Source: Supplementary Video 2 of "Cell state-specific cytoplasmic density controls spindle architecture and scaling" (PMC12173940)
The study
The authors drive mouse embryonic stem cells (R1/E line) towards neural fates as an adherent monolayer, image cells live throughout differentiation, and ask how the size and architecture of the mitotic spindle relate to cell size and cell state.

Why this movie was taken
It is part of the basic description of the culture model, with no drug or osmotic treatment mentioned. In this culture the differentiating cells form groups called neural rosettes; the paper calls the rosette centre the 'apical' side. The cells stably express tubulin::GFP (grey; microtubules and soluble tubulin), and chromatin is stained with SiR-DNA (shown in cyan-blue). Single panel, confocal time-lapse, 5 min per frame, 140 frames; the printed clock (hh:mm) runs from 00:00 to 11:35. The clock is movie time; the day of differentiation is not stated. Scale bar 25 µm.

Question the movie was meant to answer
How do the nuclei of rosette cells behave over time, and where in the rosette, if anywhere in particular, do cells divide?

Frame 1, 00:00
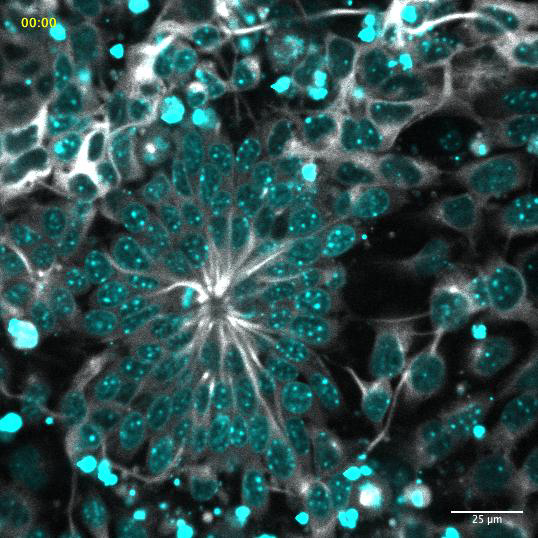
Neural progenitor-like cells have organised themselves into a rosette roughly 100 µm across, a flat-dish counterpart of the neural tube's epithelium. Each wedge-shaped cell narrows toward a shared apical centre, where tubulin::GFP shows dense microtubule bundles converging. These bundles run along the cells' long axes and probably support their shape and carry transport. The nuclei, too wide to fit side by side at the narrow apical ends, are packed at staggered depths, making the tissue pseudostratified. Most are elongated along the radius, with the bright chromocentres of mouse interphase chromatin.

In the embryonic neuroepithelium, nuclei move basally after division, replicate DNA away from the apical surface, then return to divide there (interkinetic nuclear migration). The movie asks whether rosette nuclei do the same and whether mitosis is confined to the centre.

At this moment nearly all the rosette cells are in interphase. One compact chromatin bar without chromocentres lies beside the centre, probably a metaphase plate seen edge-on; a single frame cannot show how it got there. Outside, cells lack this shared polarity: some are spread out, others have tubulin-rich processes and may be differentiating neurons. The intensely SiR-DNA-bright clumps, mostly outside the rosette, are probably condensed chromatin of dead cells.

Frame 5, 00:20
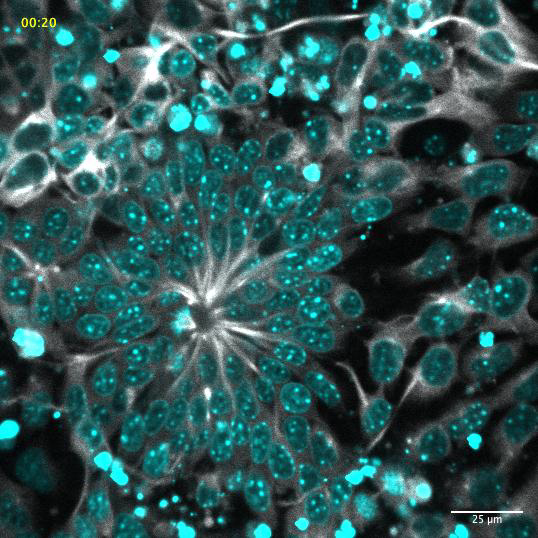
The rosette keeps its apical-basal order while one apical mitosis ends and a second assembles its spindle. By 00:10 the compact bar has given way to two small, dimmer chromatin bodies beside the apical rim, so it was probably a late plate or anaphase set whose chromatin is now decondensing, partly out of the imaged plane. Right beside it, a second cell's chromatin appears at 00:05 against a bright tubulin focus, forms a ring around a tubulin core at 00:10-00:15, and by 00:20 gathers into a broad mass next to a tapered, tubulin-rich spindle. This is probably prometaphase passing into metaphase; its chromatids have not yet parted.

Most other nuclei remain in interphase at staggered depths with little clear radial travel, so nuclear migration cannot be judged over 20 min. Radial microtubule bundles still converge centrally; the loss of one long bundle could be a focus change.

At the basal margin, one small nucleus ringed by tubulin becomes clear just outside the packed layer. It may belong to a cell leaving the epithelium. Beyond it, loosely organised cells reshape their thin processes, with one fine strand disappearing.

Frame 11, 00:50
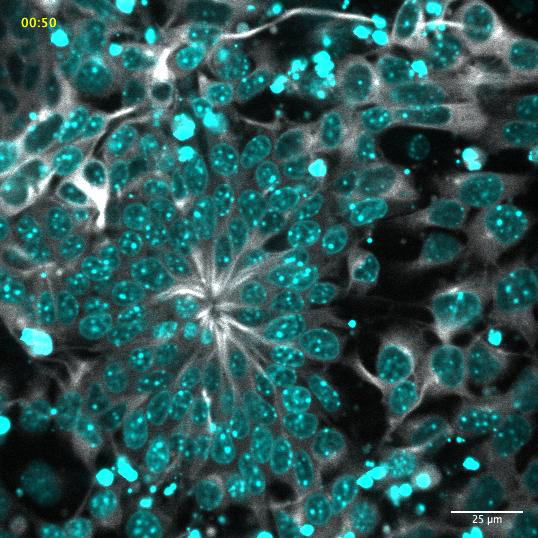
Two neighbouring cells divide beside the rosette's apical centre, both parallel to the apical rim. The cell with the spindle shows an edge-on plate at 00:25 and parting chromosome sets at 00:30; by 00:35 they are about 9 µm apart with central-spindle tubulin between them. A second cell's condensing chromatin lies about 17 µm from the centre at 00:20 and about 9 µm by 00:30, forms a plate, and by 00:40 gives two sets about 8 µm apart. In both, the axis between sisters runs almost at right angles to the radius, so these are planar divisions, which in neuroepithelia tend to leave both daughters attached at the apical side. By 00:50 the four small daughter nuclei are granular and dimmer, fitting decondensation.

On the opposite side, an interphase nucleus moves toward the centre, from about 31 µm at 00:40 to 24 µm at 00:50, a first hint of apical nuclear travel.

At the basal margin, the small tubulin-ringed cell holds its place until about 00:35, then travels roughly 12 µm in 15 min. It slides along the border and slightly outward, so it is motile, but exit from the epithelium remains a guess.

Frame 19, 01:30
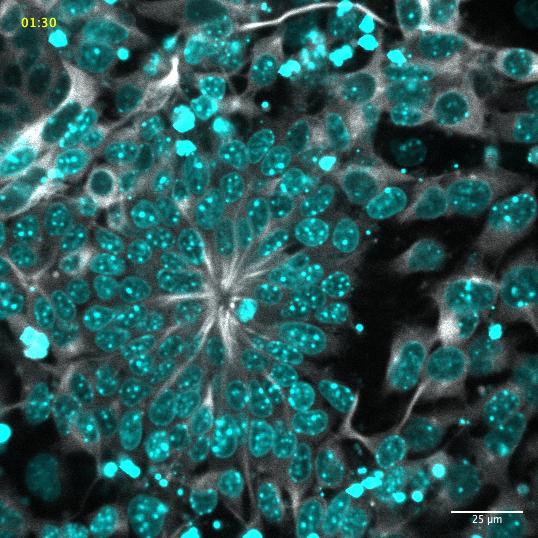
One rosette nucleus now runs to the apical centre and enters mitosis on arrival, as expected of interkinetic nuclear migration. The interphase nucleus already moving inward at 00:50 goes from about 24 µm to 19 µm at 00:55 and 16 µm at 01:00, when its chromatin is coarse and thread-like, probably prophase. At 01:05 its condensed chromosomes surround bright tubulin in a tubulin-poor, rounding cell; at 01:10 they ring a tubulin core 11 µm from the centre, probably prometaphase seen end-on. The mass is compact and 8-9 µm from the centre by 01:20-01:30, fitting metaphase or anaphase seen along the spindle axis. The nucleus stays traceable from frame to frame, so refocusing alone is unlikely. Small tubulin foci beside the lumen may be a pole or centrosomes.

The small nuclei left by the earlier divisions are no longer clear at the rim. Basal movement would explain this, but so would leaving the focal plane.

Beyond the basal margin, a neuron-like cell moves its nucleus about 20 µm between long processes, probably soma translocation driven by motors and actomyosin. The small tubulin-ringed cell dims almost in place by 01:05, suggesting that it left focus rather than crawled away.

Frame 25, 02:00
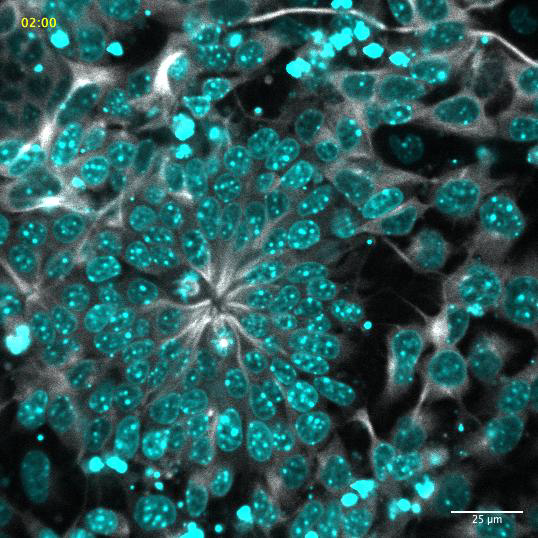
The second-flank mitosis ends and two more rosette cells enter division at the apical centre. The compact chromatin of the first swells and dims where it lies at 01:35 and is a granular nucleus by 01:45, so it has left mitosis; its sister probably lies above or below the imaged plane. Bright tubulin foci persist at the lumen without its chromatin, perhaps apical centrosomes or midbody remnants.

Of the two new mitoses, both conspicuously condensed by 01:55, one has chromatin in a broken ring around a tubulin-rich core at 02:00, probably prometaphase seen near end-on; the other has a bright tubulin focus against its chromatin, probably a pole or early spindle. The ring cell's nucleus approached first: it lay about 17 µm from the centre at 01:30 and 12 µm by 01:45-01:50, becoming coarsely granular as it came. This is a slower apical shift than the previous cell's run, but it is again followed by mitosis at the rim.

At the basal margin, a small tubulin-ringed cell is clear at 01:30, then narrows and vanishes by 01:45, probably by leaving focus. Nearby non-rosette cells extend fine processes across the cell-free gap.

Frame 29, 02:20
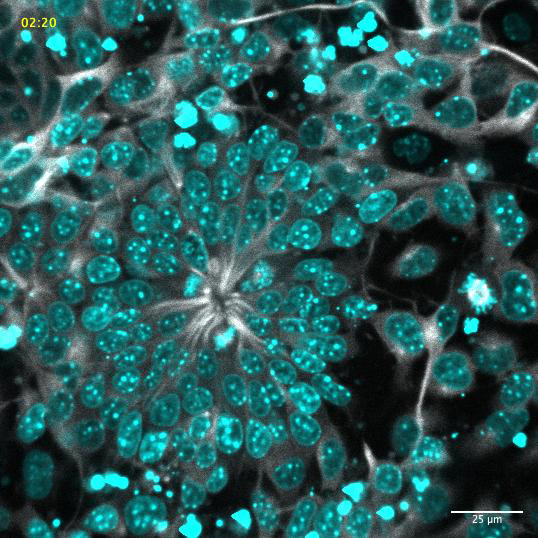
Both apical mitoses progress toward metaphase without separating chromatids. On one flank, the end-on prometaphase ring with radiating chromosome arms at 02:05 gives way to a compact bar by 02:20, consistent with congression plus spindle tilting. On the other, chromatin around the bright tubulin focus gathers into a dense mass from 02:15. Two further nuclei near the lumen join the cluster: one shows coarse threads by 02:15 and rings a tubulin core at 02:20, the other, about 20 µm from the centre, has prophase-like clumped chromatin. Four neighbouring cells are therefore in or near mitosis together.

Outside the rosette, a spread cell gives the clearest mitotic entry so far. Its large interphase nucleus becomes granular by 02:05, and by 02:15 its chromosomes form a roughly 10 µm ring around an intense tubulin core, so its nuclear envelope probably broke down after 02:10 and an end-on spindle assembled within about 5 min. It has no shared apical centre nearby, so mitosis in this culture does not require one; the apical bias probably reflects epithelial polarity in the rosette. No rosette nucleus makes a long radial run in these 20 min.

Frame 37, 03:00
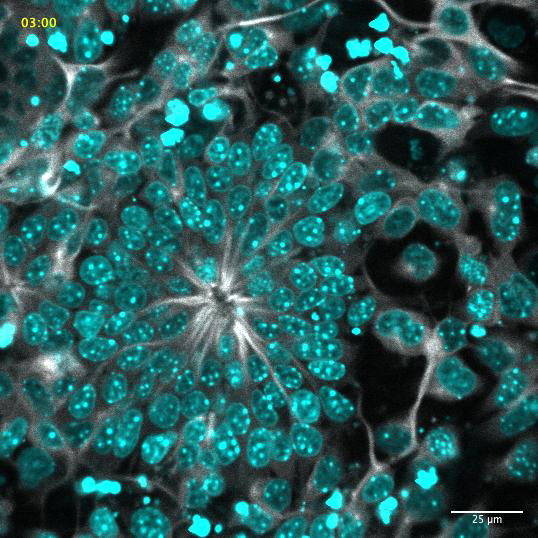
Several rosette cells complete mitosis together, and a daughter nucleus is seen returning basally. On one flank an edge-on plate at 02:25 becomes two chromosome sets about 8 µm apart at 02:30, with bright tubulin between them at 02:35. On another, the cell in prometaphase at 02:25 has sets 6 µm apart at 02:35 and 9 µm at 02:40, parting along the rim. A fourth cell shows two spindle poles at 02:30, a chromosome ring at 02:40-02:45 and dimming chromatin by 03:00. The bar seen at 02:20 is already decondensing by 02:25, so it was probably one anaphase set.

One daughter of the 02:30 anaphase, in focus throughout, moves from about 17 µm to 29 µm from the centre by 03:00 while it regains chromocentres; its sister stays near 18 µm. A blurred granular nucleus from the 02:20 mitosis seems to move outward too. With the earlier inward run, both legs of interkinetic migration are now visible, though in different cells.

Outside, chromosomes still massed around the spindle at 02:25 form two sets about 13 µm apart by 02:35 and remain granular at 03:00. A cell with almost no tubulin::GFP aligns its chromosomes in a narrow bar by 03:00.

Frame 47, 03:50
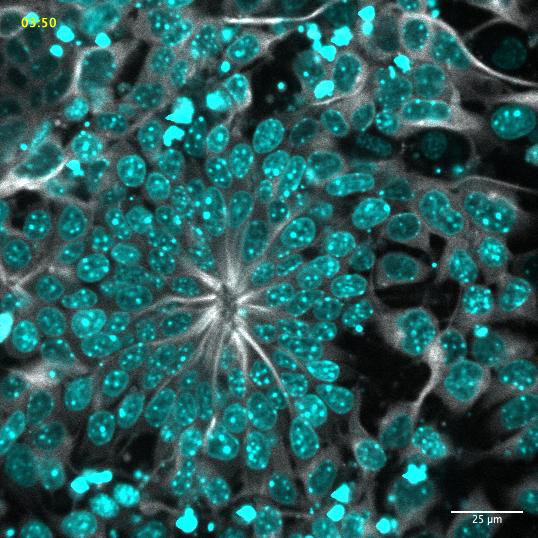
Two cells outside the rosette complete chromosome segregation, confirming that this culture also divides without rosette polarity. The cell with almost no tubulin::GFP keeps a compact plate until at least 03:15; by 03:25 its chromatin forms two sets about 15 µm apart, confirming metaphase then anaphase. Its chromatids presumably ride on an unlabelled spindle. By 03:50 rounder, dim daughter nuclei lie about 20 µm apart, fitting decondensation and envelope reformation.

A tubulin-expressing cell beyond it is faster: a large, diffuse nucleus at 03:00 gives way by 03:10 to condensed chromatin with intense tubulin foci, probably spindle poles, and two separated sets by 03:25. A thin tubulin strand beside one daughter at 03:35 is probably a midbody bridge; its nuclei regain granular interphase texture by 03:50.

The rosette shows no convincing new mitosis. Interphase nuclei occupy the apical rim, suggesting a lull between divisions. The daughter nucleus that moved out before 03:00 settles about 30 µm from the centre with clear chromocentres, and its sister stays near 20 µm, so the return leg has stopped. Beyond the basal margin, a neuron-like soma appears to advance about 11 µm along its process.

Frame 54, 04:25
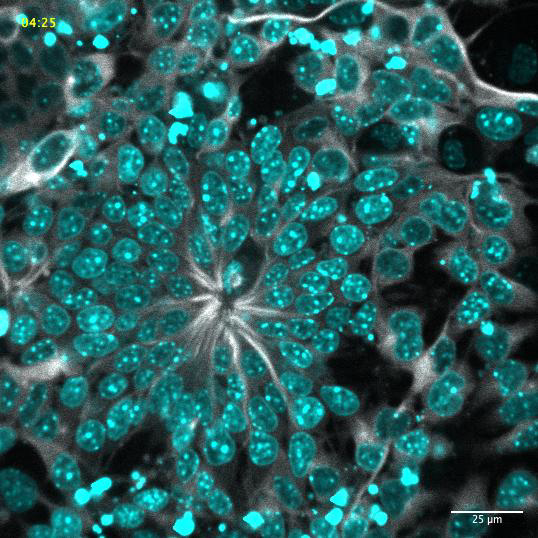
The rosette's lull ends as another cell enters mitosis beside the apical centre. Its nucleus is present throughout: it lies about 17 µm out at 04:00-04:05, and by 04:15 its chromatin is coarsely clumped, probably prophase. By 04:20 condensed chromatin surrounds a tubulin-bright core about 9 µm from the centre, and at 04:25 it partly rings that core, probably a prometaphase spindle seen obliquely. A tubulin-poor space extends basally behind the chromatin, probably the cytoplasm of the rounding cell, so its contents may be drawn toward the apical attachment as it rounds up.

The chromatin thus moved roughly 8 µm inward between 04:15 and 04:25, much of it as the cell rounded. This is a shorter approach than the run before 01:05, and it starts from a nucleus already fairly apical. Other interphase nuclei show no comparable run.

Beyond the basal margin, a neuron-like cell's process shortens by roughly 10 µm after 04:10, leaving a blunt tubulin-rich stub; it probably retracted. Nearby, another long process becomes visible from 04:15, through growth or refocusing.

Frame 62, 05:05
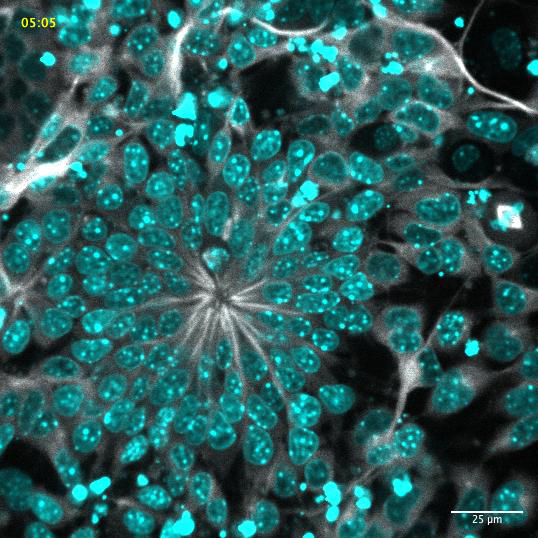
One apical mitosis finishes and another begins, while two cells outside the rosette divide as well. The prometaphase chromatin compacts against the lumen at 04:40, then swells and dims in place from 04:45, so the cell has left mitosis; one daughter is in the imaged plane. Its granular nucleus moves from about 9 µm at 04:40 to 18 µm by 05:00, a basal return like the earlier one. On an adjacent flank, a nucleus in prophase about 22 µm from the centre at 04:50 condenses in a rounding, tubulin-poor cell and sits on a clear spindle 15-16 µm out by 05:00, so condensation again begins before the chromosomes reach the rim.

Outside, a tubulin focus indenting a nucleus at 04:25 becomes an intense probable spindle by 04:30. Between 04:50 and 05:00 it gives way to a narrow tubulin strand with nuclei on either side, probably a midbody bridge after anaphase.

A second outside cell builds a diamond-shaped spindle around its chromosomes by 05:05. Its cytoplasm is dark, probably because much of its soluble tubulin has been drawn into the spindle's microtubules.

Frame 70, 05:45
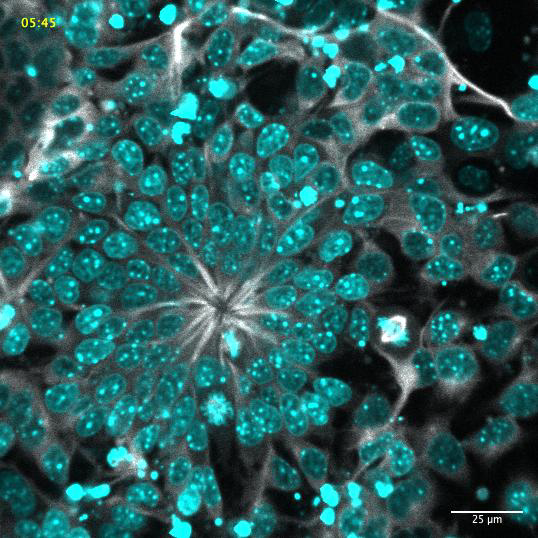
The rosette completes a clear planar division at its apical side, starts two more mitoses there, and shows one cell condensing far from it. The rounded cell has an edge-on plate aligned along the radius at 05:10; by 05:15 it gives two sister sets about 6 µm apart along the rim, which decondense into paired daughter nuclei by 05:25. On the opposite flank, condensed chromatin with bright spindle tubulin appears by 05:25 and becomes a roughly radial bar by 05:45, probably a plate seen edge-on. Beside it another condensed mass enters the plane about 18 µm out at 05:30, is a bright bar about 15 µm out at 05:35, then leaves focus.

At 05:45 a further cell, about 37 µm from the centre, has loose, radially splayed chromosomes with faint tubulin among them in a dark, rounded cell, so it is in late prophase or prometaphase well away from the apical surface. Its next position tests interkinetic migration directly.

Outside, the diamond-shaped spindle gives way by 05:20 to two chromosome sets about 13 µm apart, with central-spindle tubulin between them. By 05:40 this narrows to a short, bright bar, probably a midbody bridge. Another cell beyond the basal margin assembles a spindle by 05:40.

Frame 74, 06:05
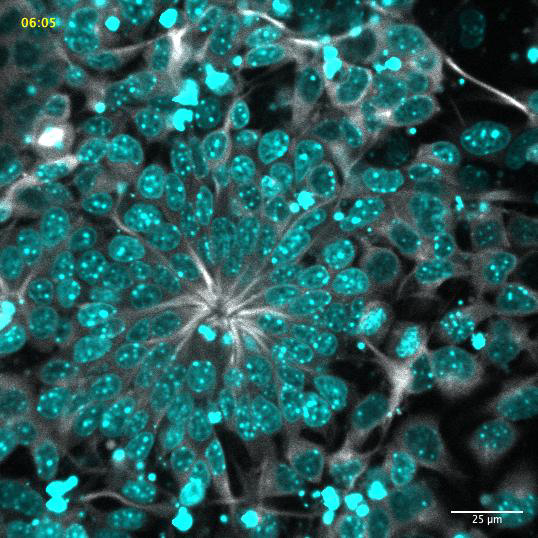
The rosette now gives its fastest view of interkinetic nuclear migration, ending in division at the rim. The condensing cell flagged at 05:45 moves radially inward, its chromatin going from about 37 to 22 µm in 5 min, then to about 16 µm at 05:55 and 10 µm at 06:00. Dark, tubulin-poor cytoplasm trails basally behind it, so mitotic rounding toward an apical attachment may contribute. In other neuroepithelia, dynein or actomyosin drives the late apical run (actomyosin in zebrafish retina, PMC2791877); neither is visible here. Chromatin curves around a tubulin-rich core by 05:55-06:00, and at 06:05 two compact sister sets lie about 7 µm apart, both 8-9 µm from the centre, so the chromatids parted along the rim. A small bright chromatin body stays near the old site, probably debris.

The apical bar seen at 05:45 becomes irregular and disappears by 05:55 without visible anaphase, leaving its predicted division along the rim untested.

Outside, a metaphase cell at 05:50 has sister sets 12 µm apart by 05:55. By 06:05 they are granular, and tubulin signal returns around the daughters, fitting spindle disassembly. A distant tubulin-rich cell condenses its tubulin into an intense focus, probably a new spindle.

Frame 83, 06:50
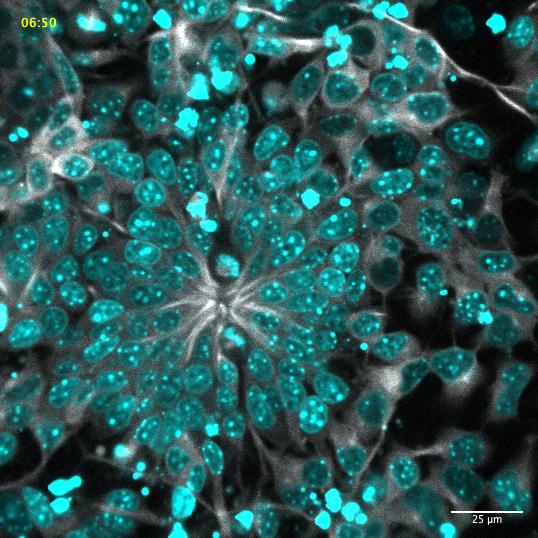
One daughter of the migrating cell now travels back basally, completing a round trip. The sister nuclei lie 8-9 µm from the centre at 06:05; one moves to about 13 µm at 06:10, 20 at 06:15 and 30 by 06:30 while it decondenses, whereas its sister goes only to about 14 µm. Within 45 min this lineage moved in, divided at the rim and sent one nucleus out again.

Apical mitosis then resumes. By 06:30 a nucleus on another flank has prophase-like chromatin about 18 µm from the centre; it condenses around a spindle in a rounded, tubulin-poor cell and reaches about 15 µm by 06:50. A plate with spindle tubulin also appears next to the centre from 06:45.

About 30 µm out, a nucleus brightens and collapses by 06:35, then breaks into several smooth, intensely bright lumps by 06:50. With no spindle or equal sister sets, apoptosis is more likely than basal mitosis.

Outside, the tubulin-rich cell confirms its suspected spindle: by 06:20 dense microtubules bridge chromosome sets about 16 µm apart. This shrinks to a probable midbody around 06:35 and fades. The daughters of the 05:55 anaphase regain distinct chromocentres by 06:50.

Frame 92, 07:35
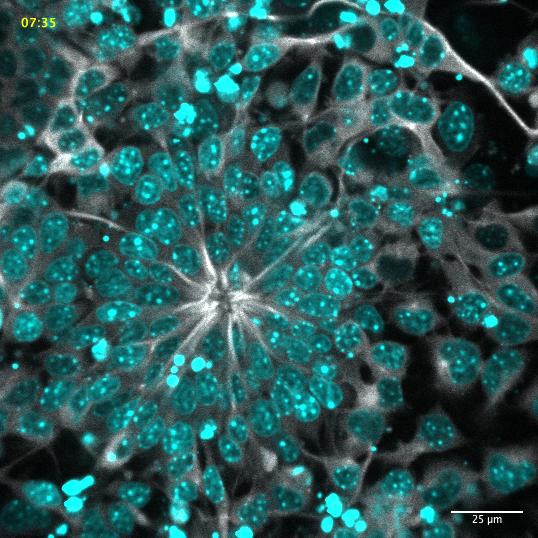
Two apical mitoses finish in the rosette, one of them dividing obliquely. The upper cell's compact plate at 06:55 gives two sister sets about 9 µm apart at 07:00, nearly 40° from the radius rather than along the rim. The outer daughter moves from about 20 µm to 31 µm from the centre by 07:15 while its sister settles near 19 µm; division orientation and basal return may both contribute. The second cell's chromatin is a compact crescent at 07:00 and a granular nucleus by 07:05. A small chromatin body with a bright tubulin focus appears beside the centre at 07:30; whether it is mitotic is unclear.

Nearer the base, bright granular chromatin at 07:10 resolves into several smooth spheres by 07:30, about 28 µm from the centre, probably apoptotic nuclear fragmentation within the epithelium. The lumps collapsed at 06:50 bead further at 06:55 and are gone by 07:00.

Outside, coarse prophase-like chromatin at 06:50 gives way by 07:00 to condensed chromosomes around an intense spindle, in cytoplasm darkened probably as soluble tubulin polymerises. Sister sets are already about 15 µm apart at 07:15, so anaphase began around 07:10. By 07:35 the daughters lie about 13 µm apart, perhaps as they respread.

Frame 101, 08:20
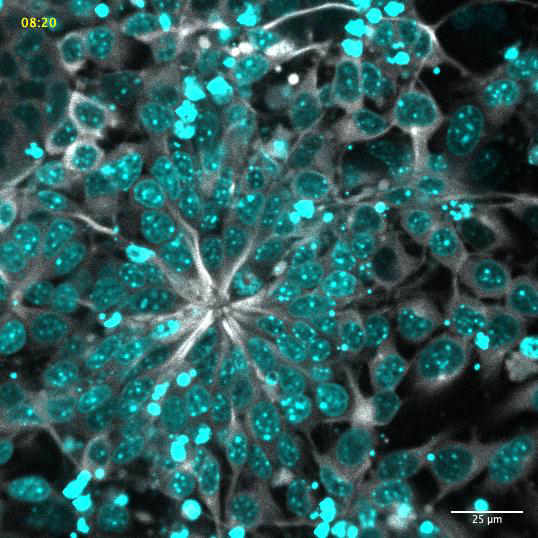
Cell death dominates this interval in the rosette. Two nuclei in its mid-to-basal zone brighten, show dark hollows around 08:05 and are compact lumps by 08:20. A prometaphase ring can look similar, but without a clear spindle or sister sets I favour apoptosis. The earlier smooth spheres string out radially and shift several µm basally, perhaps pushed or carried by neighbours.

Mitosis may be resuming apically. By 08:20 coarse chromatin surrounds a paler core about 12 µm from the centre, resembling late prophase or prometaphase; its arrival was not resolved. Radial microtubule bundles still converge centrally, so polarity survives the nearby deaths.

Outside, a short tubulin bar between the recent daughters at 08:00–08:05 is probably their midbody bridge, about 45 min after anaphase; both regain distinct chromocentres by 08:20. Elsewhere, tubulin-rich blebs appear at 08:00 and resolve into separate round bodies, probably a dying cell or fragmenting neurite. A neuron-like cell narrows its broad process to a stalk.

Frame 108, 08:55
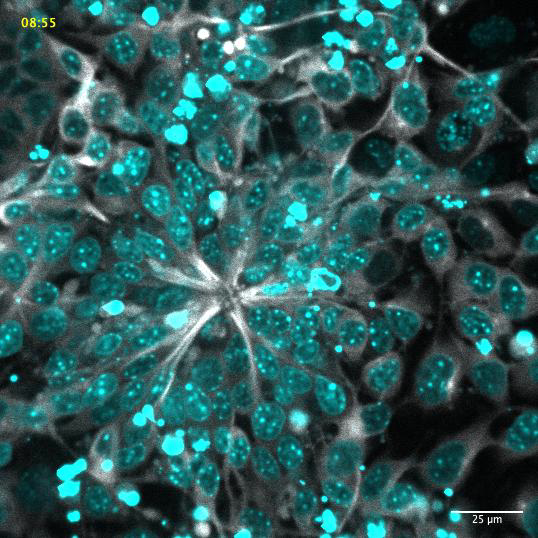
Two rosette cells are in mitosis beside the apical centre while others die further out. The apical candidate proves to be a division: its chromosomes surround a tubulin core at 08:25-08:30, compact against the lumen at 08:40, then broaden and dim from 08:45 to 08:55 without leaving the plane, so the cell exits mitosis with its sister probably out of focus. On another flank, tubulin foci appear in clumped chromatin at 08:35 within a dark, rounded cell, and by 08:45 the chromosomes form a plate about 12 µm from the centre, which has tilted by 08:55.

About 35 µm from the centre, a nucleus still in interphase texture at 08:20 has brightened into coarse clumps by 08:40 and becomes a smooth, hollow chromatin ring by 08:50. The hollow holds no tubulin-rich spindle, so this is probably apoptotic chromatin collapsing against the nuclear edge, not prometaphase. Earlier apoptotic spheres shift further basally, perhaps displaced or carried by neighbours.

Outside, a cell with almost no tubulin::GFP enters mitosis. Its large nucleus becomes granular by 08:40, rounds up, and contains discrete chromatin clumps by 08:55. The nearby neuron-like cell loses its stalk; its persistent perinuclear tubulin focus is probably the centrosome.

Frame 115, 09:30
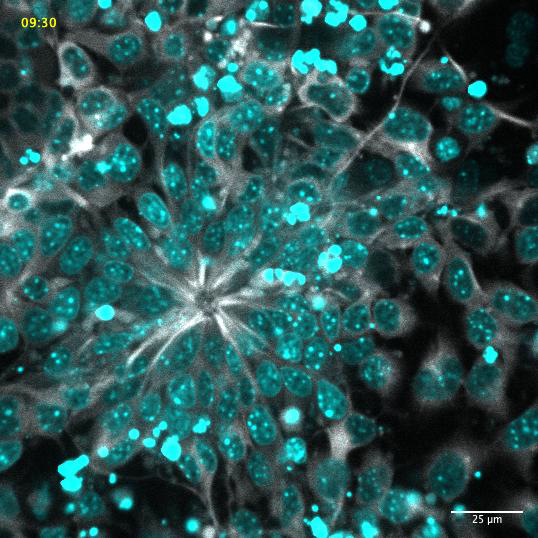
Apical mitosis continues in the rosette alongside nuclear fragmentation. The cell with the tilted plate at 08:55 compacts its chromosomes 12-14 µm from the centre at 09:00-09:05 and leaves a small decondensing nucleus by 09:10, which drifts to about 17 µm by 09:30. On another flank a compact chromatin mass appears 13 µm out in a dark, rounded cell at 09:15 and is a bar at 09:20. A third cell divides slightly deeper: from 09:10 it carries a plate lying across the radius, with spindle tubulin on its apical and basal sides, 25 µm out and then 20 µm at 09:20. Its spindle therefore points along the apicobasal axis, unlike the planar divisions; at 09:25 a dense ball 26 µm out with a tubulin strand on its apical side is probably one sister set.

The hollow nucleus keeps its ring until about 09:05, breaks into lobes by 09:10 and remains as smooth bodies at 09:30, supporting apoptosis. A second nucleus, closer to the centre on the same radius, clumps by 09:05 and fragments too.

Outside, the cell with almost no tubulin::GFP aligns its plate by 09:10 and has two sets about 15 µm apart by 09:25. A tubulin-rich neuron-like cell collapses into an irregular clump.

